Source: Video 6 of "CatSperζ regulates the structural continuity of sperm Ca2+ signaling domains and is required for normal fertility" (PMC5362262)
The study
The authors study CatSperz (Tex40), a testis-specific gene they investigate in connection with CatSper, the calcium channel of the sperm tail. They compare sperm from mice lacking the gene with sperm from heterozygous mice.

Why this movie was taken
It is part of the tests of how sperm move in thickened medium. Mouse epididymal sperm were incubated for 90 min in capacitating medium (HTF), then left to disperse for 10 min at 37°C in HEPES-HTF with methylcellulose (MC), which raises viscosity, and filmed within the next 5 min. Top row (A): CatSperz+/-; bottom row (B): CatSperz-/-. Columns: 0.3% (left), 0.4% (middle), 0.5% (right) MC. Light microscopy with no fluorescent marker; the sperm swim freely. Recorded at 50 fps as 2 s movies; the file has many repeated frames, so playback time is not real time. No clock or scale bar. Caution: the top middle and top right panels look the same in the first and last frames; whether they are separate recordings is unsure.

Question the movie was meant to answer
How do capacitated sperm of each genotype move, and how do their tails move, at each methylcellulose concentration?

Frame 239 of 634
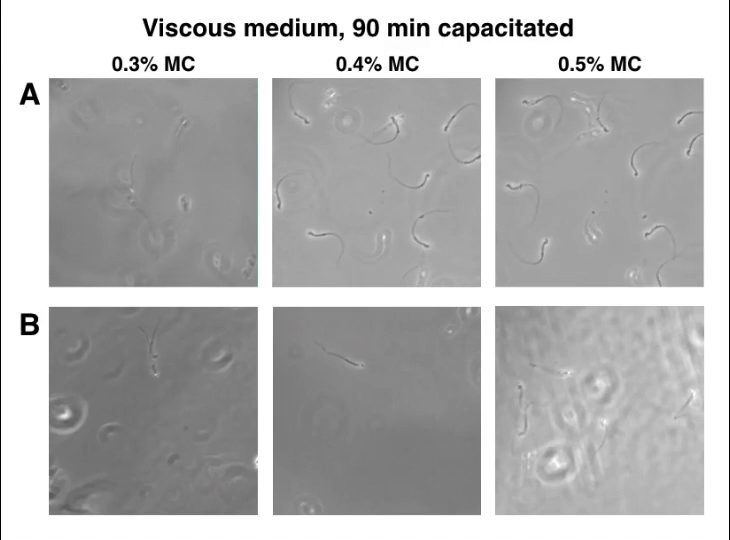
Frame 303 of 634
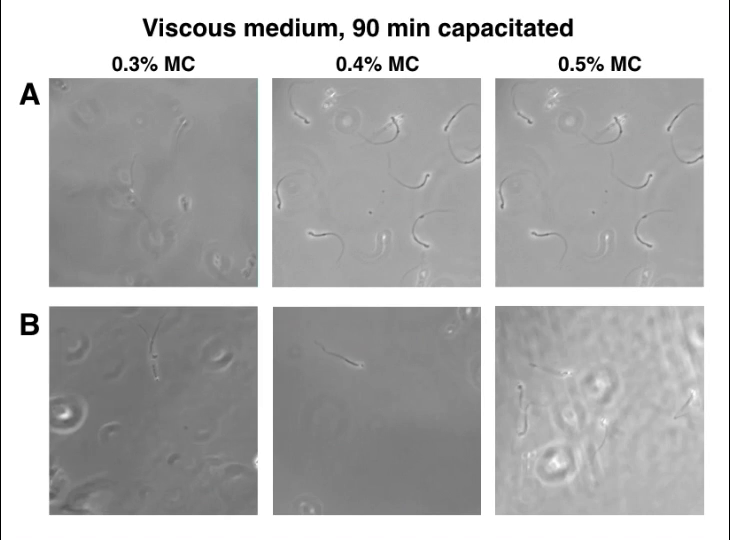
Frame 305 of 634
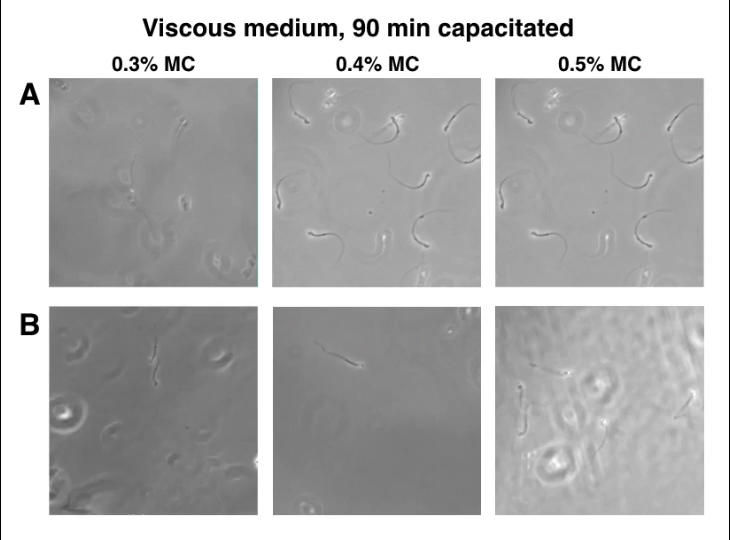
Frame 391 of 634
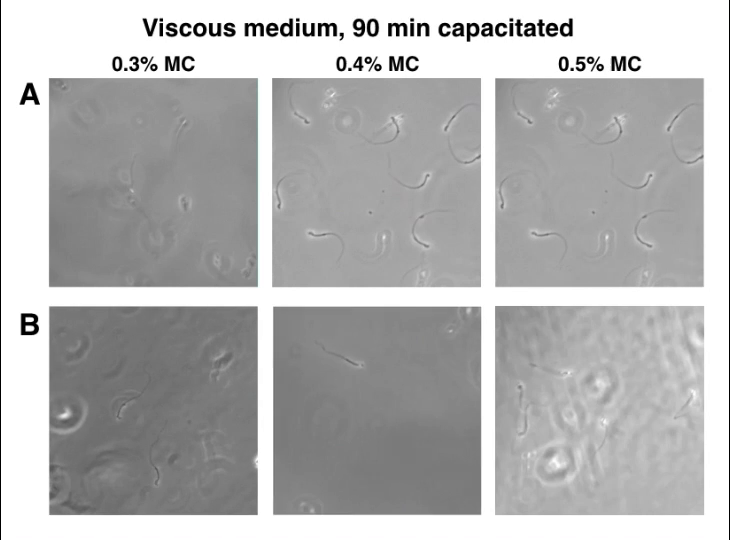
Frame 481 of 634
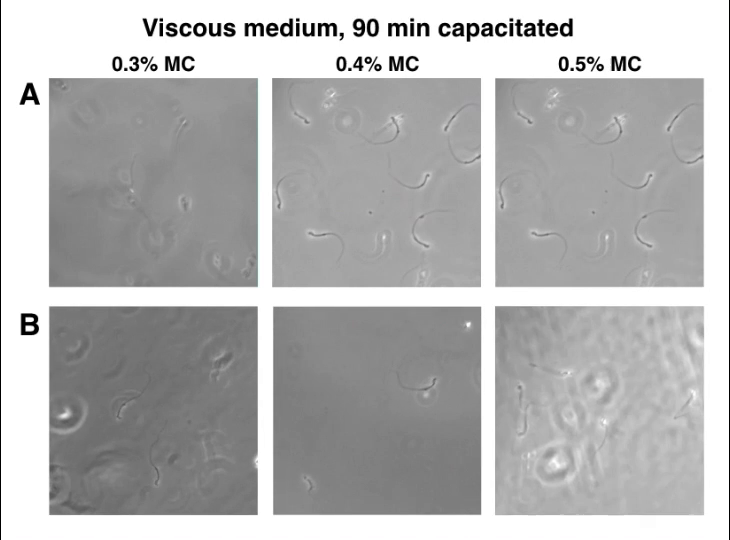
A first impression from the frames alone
Null sperm appear to keep rolling, while pivoting heterozygous sperm appear locked in one orientation. Seen: the leading null sperm at 0.3% hooks to one side and then the other about every 11 frames, with straight, bright-headed views between, and advances almost straight. The 0.4% null cell alternates straight and S profiles with changing head brightness. Heterozygous cells keep one concave side and an even head brightness while they turn. Established: rolling lets an asymmetric beat give a near-linear path. Inference: part of the apparent loss of one-sided bending in nulls may be a difference in rolling rather than only weaker Ca2+-dependent curvature. A symmetrical beat with tilting is an alternative. Few cells, and possibly different distances from the surface.

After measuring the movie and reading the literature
Mutant sperm roll; comparison sperm may be stuck
Two of three followed sperm lacking CatSperz roll about their long axis in thickened medium, as the paper already says, while all five followed comparison sperm spin in place without rolling; these five come from one recording shown twice and behave like cells trapped at the glass, so the contrast cannot be credited to the gene.

A mouse sperm that beats more strongly to one side can still swim straight if it rolls, because the bias then points alternately left and right. The first reader saw this in CatSperz-null sperm and not in heterozygous ones. Rolling is well supported in two of three followed null cells; the genotype contrast is not established, because neither depth nor attachment can be measured here.

The leading null cell at 0.3% methylcellulose changes bend side with a full period of 21 file frames (R2 0.83; no shuffle did as well). Between sides it looks straight and its head flashes (Spearman -0.80). The 0.4% null cell alternates too. The second 0.3% null cell does not keep rolling: it holds one side for about 0.9 s. Rolling is inferred from two-dimensional images.

Five of five heterozygous cells followed in the 0.4%/0.5% field pivot counter-clockwise by 167-250 degrees. Their heads make little net progress (0.26-0.44 against 1.08-1.72 px/frame in the nulls), and bend and brightness are unrelated. The same measurement thus separates the two behaviours. Strict one-sidedness is clean in two cells (31/31 frames each); the other three show brief opposite bends or failed traces. The two panels are one recording, 90 file frames apart (correlation 0.94-0.95), so this is one field and its concentration is uncertain.

Swimming state explains the contrast at least as well as genotype. In Video 5, three of four null cells reverse sides but one pivots through 348 degrees; neither of two heterozygous cells clearly rolls, which speaks somewhat for genotype before capacitation. The only in-focus heterozygous cell at matched 0.3% swims straight, then tumbles. Babcock and colleagues described both states in mouse sperm: free cells roll, attached ones cannot and may spin, and both coexist. Bull sperm stop rolling as viscosity rises.

The source paper already says null sperm rotate and migrate linearly, even at higher viscosity, citing this movie. Its rotation rates are 2.4 versus 3.8 before and 3.1 versus 3.4 after capacitation, so the reported difference lies mainly in uncapacitated sperm. In the passages read, it does not mention that this heterozygous field does not roll, although it says capacitated heterozygous sperm rotate.

That rolling could disguise one-sided bending is sound mechanics, but untested here. It cannot replace the proximal rigidity reported in attached cells (Fig 2F). Many cells at matched depth and viscosity would be needed. The finding is ordinary; the duplicated panel is its most useful practical point.

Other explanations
1) Genotype difference in rolling after capacitation. For: direction agrees here and in Video 5. Against: paper's 90 min rates are close (3.1 +/- 0.2 het, 3.4 +/- 0.3 null, 12 cells each, in HTF), with a marked genotype difference only at 5 min, 2.4 versus 3.8. Those rates are not in 0.4-0.5% MC, so it is not excluded. 0.2 as main cause.
2) Viscosity stops rolling in the more asymmetric hets first, as in bull sperm (PMC8387022). Fits het locked at 0.4/0.5% and free at 0.3%, but one field with an ambiguous MC label. 0.15 as main cause.
3) In-plane symmetrical beating with tilt in the nulls, no rolling. Against: bend and head brightness are inversely related in the leading null (-0.80) but not in 5 of 5 beating hets; a slow 21-frame cycle. Abortive rolls can flash the head, so flashes alone prove nothing. No 3D data. 0.07.
4) Decoding or repeated-frame artefact: each moving stretch changes continuously; rejected.

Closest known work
Nearest: PMC5362262 (source, opened) reports that nulls rotate and swim linearly in MC, with rotation rates. PMC4354980, Babcock 2014 (opened): mouse sperm roll so an asymmetric beat gives a linear path; non-rolling cells circle, counter-clockwise or clockwise by which cheek faces; attached cells cannot roll and may spin; head flashes mark full or abortive rolls; states coexist in a field. No CatSper mutant; the passages read show no MC. PMC8387022 (opened): in bull sperm, rolling straightens asymmetric swimming, and viscosity suppresses rolling and gives circling. What is left as new: only that the het field of this movie does not roll, against the text's general statement, and that it is shown under two MC labels. PMC6023239 and PMC11809349: abstract openings only. Miki & Clapham 2013 could not be read (id tried PMC3987758). Schiffer 2020 (human sperm rotation without CatSper): title in a reference list only.

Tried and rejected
Template matching of the het field to Video 5: best 0.42, no evidence of reuse from Video 5. First tracing failed late on three het cells; redone with tail direction set by hand, better but still failing in several frames of the upper-left cell, so its bend is weak evidence and its brightness and heading are used instead. A period from head brightness alone was poor (R2 0.24). The apparent 1.4 turns/s is not compared with Fig 6D, because medium and counting method differ. My earlier wording that hets 'keep one side' was narrowed after a check.

